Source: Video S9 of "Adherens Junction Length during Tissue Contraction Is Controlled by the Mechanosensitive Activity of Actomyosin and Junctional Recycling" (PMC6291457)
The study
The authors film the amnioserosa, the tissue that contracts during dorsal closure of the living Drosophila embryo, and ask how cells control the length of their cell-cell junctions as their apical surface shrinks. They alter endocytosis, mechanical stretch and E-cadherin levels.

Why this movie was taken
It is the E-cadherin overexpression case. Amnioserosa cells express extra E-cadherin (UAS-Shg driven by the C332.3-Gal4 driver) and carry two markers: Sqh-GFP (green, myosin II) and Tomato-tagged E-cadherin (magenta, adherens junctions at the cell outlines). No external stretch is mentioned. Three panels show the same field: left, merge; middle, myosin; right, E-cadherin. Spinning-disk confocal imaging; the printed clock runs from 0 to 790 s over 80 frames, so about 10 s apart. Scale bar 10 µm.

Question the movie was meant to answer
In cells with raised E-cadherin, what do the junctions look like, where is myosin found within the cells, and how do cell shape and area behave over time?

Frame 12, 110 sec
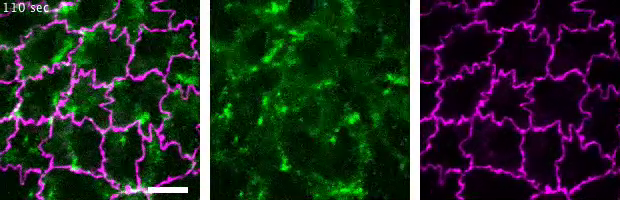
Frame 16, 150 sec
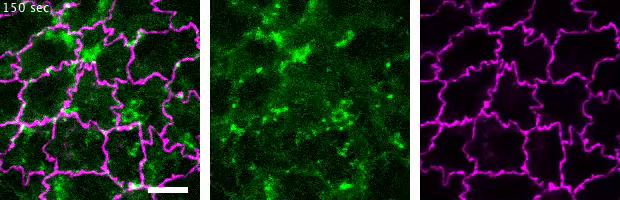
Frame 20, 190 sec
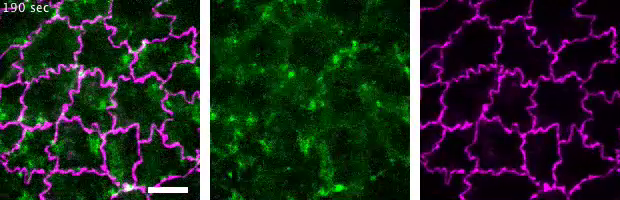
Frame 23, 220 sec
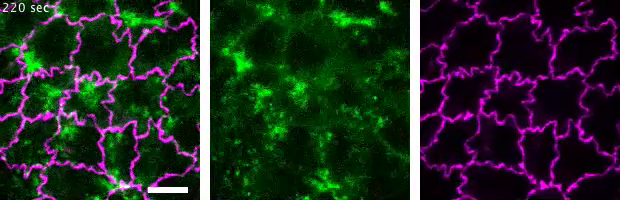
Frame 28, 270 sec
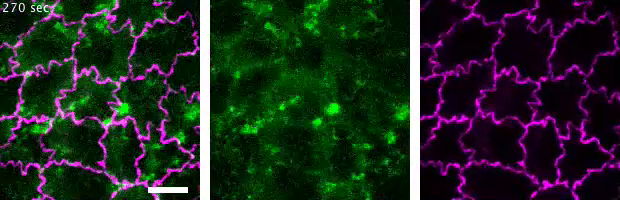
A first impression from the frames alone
A junction almost collapses into a four-way contact, then grows back with the same neighbours. Seen: this short border is several micrometres long at the start, almost disappears at about 130-190 s so that four cells nearly meet, and is several micrometres long again by 220-290 s in the original orientation. Myosin is dense just above it at 130-150 s and overlaps the contact at 180-190 s. Inference: this looks like an aborted neighbour exchange. The junction shrinks under a shared contraction but neither resolves into a new contact nor stays short. Raised E-cadherin or slow junction removal might make such collapse reversible, but one event cannot show this.

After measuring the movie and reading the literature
A short cell border shortens but never vanishes
One short, wrinkled cell border loses nearly half of its end-to-end length after the cell above contracts and then recovers, but its two ends stay about 2 µm or more apart and no cells change neighbours, so it is a fold and shortening rather than a near-loss of the contact.

First, what cannot be settled: there is one border, one main event, one overexpressing embryo and no depth data. Cause is untested.

In the amnioserosa, cells pulse: myosin gathers under the apical surface, the cell shrinks, then relaxes. In this embryo, with extra E-cadherin, borders are wrinkled. The first reader saw one short border shrink almost to a point, so that four cells nearly met, then regrow, and suggested an aborted neighbour exchange.

The shortening and recovery are real. The ends of the border come from about 4.4 µm to about 2.5 µm apart at 190 s and return to 4.5 µm by 290 s. Its two owner cells touch in 80 of 80 frames and the opposite pair in none.

The near-collapse is not. At 130 s the ends are still 4 µm apart, and even the least favourable placement at 190 s leaves about 2 µm. From 120 to 170 s the border bows beside the first stretch of the next wrinkled border, as two parallel lines, which makes the spot look crowded. A pure fold is not proven either: retracing gave a contour of roughly 4.5-5.3 µm to 160 s but only 2.9-3.4 µm at 180-190 s, where the fold cannot be resolved. Some length may really be lost for about 30 s.

The likely setting is ordinary pulsing. Myosin above the border peaks at 140 s, the cell holding it is smallest at 150 s, and the border is shortest at 190 s. All four interior area minima of that cell have a border minimum nearby, but two of six border minima have none, and the correlations are near the limits expected by chance once the main event is left out. The link is plausible, not shown.

Recovery does not need extra E-cadherin. One wild-type border goes from 2.2 to 4.4, to 2.8 and back to 4.4 µm with the same neighbours. More borders vary strongly in this embryo than in the wild type (10 of 28 against 1 of 24), which goes against calling them equal, but the borders are shorter and segmentation errors inflate it.

The source paper already shows ruffled, low-straightness borders and medial myosin in this genotype, and calls the cells pulsatile; its Figure S5 gives area traces only for E-cadherin knock-down. A later study found no vanishing junctions in amnioserosa, and real reversible four-way contacts are known in the fly notum. What is left is a description of one border folding and recovering: ordinary, low interest.

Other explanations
1) Real partial loss and regain of junction length (an early, incomplete collapse), about 15%. For: end-to-end distance falls about 45%, traced contour falls by about a quarter to two fifths at 180-190 s, myosin overlaps the border then. Against: never nearer than about 2 µm, and contour is back by 210 s.
2) Tilt or fold out of plane as main cause, about 8%; possible contributor. For: no depth data and contour apparently drops. Against: both lines stay visible to 170 s.
3) Reversal specific to raised E-cadherin or slow junction removal, about 2%. Against: one WT border makes a similar reversible excursion. For: over 620 s, 10 of 28 borders in S9 against 1 of 24 in WT vary by 40% or more (medians 0.36 and 0.31); but S9 borders are smaller, segmentation jumps inflate S9, sampling is 10 s against 20 s, and it is one embryo each.

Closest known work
Nearest: PMC6291457 (source, opened): same genotype, ruffled, low-straightness, pulsatile; this single event not described.
PMC5703647 (opened, passages): fly notum; cells at a four-way vertex often fail to exchange and the junction re-forms in the original topology. Same kind of outcome as the first reader proposed; differs in tissue, junctional myosin, and a four-way stage really reached.
PMC10775355 (opened, passages): amnioserosa, tens of embryos, no vanishing junctions or neighbour exchanges except ingression. Agrees; no E-cadherin overexpression in passages read.
PMC4656187 (opened, passages): amnioserosa area fluctuations with medial myosin, 1.5-6 min; nothing on border folding in passages read.
PMC6037471 (abstract only): vertex sliding in germband extension.
Left as new: only the description of one border folding and recovering.

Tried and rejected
Watershed vertices at frames 14 and 16-20 (jumped the fold). First contour tracing at frames 16-17 (strayed onto the neighbouring line; redone), so the earlier claim that contour is conserved while straightness falls to 0.6 is withdrawn as a firm number. Hand-placed points (25 frames) gave r=0.09 with cell 11 area and about -0.6 with cells 8 and 13; over all 80 frames the latter are not supported (0.34 and -0.26 at zero lag). First WT comparison included the STRETCH title card; redone on frames 1-32.

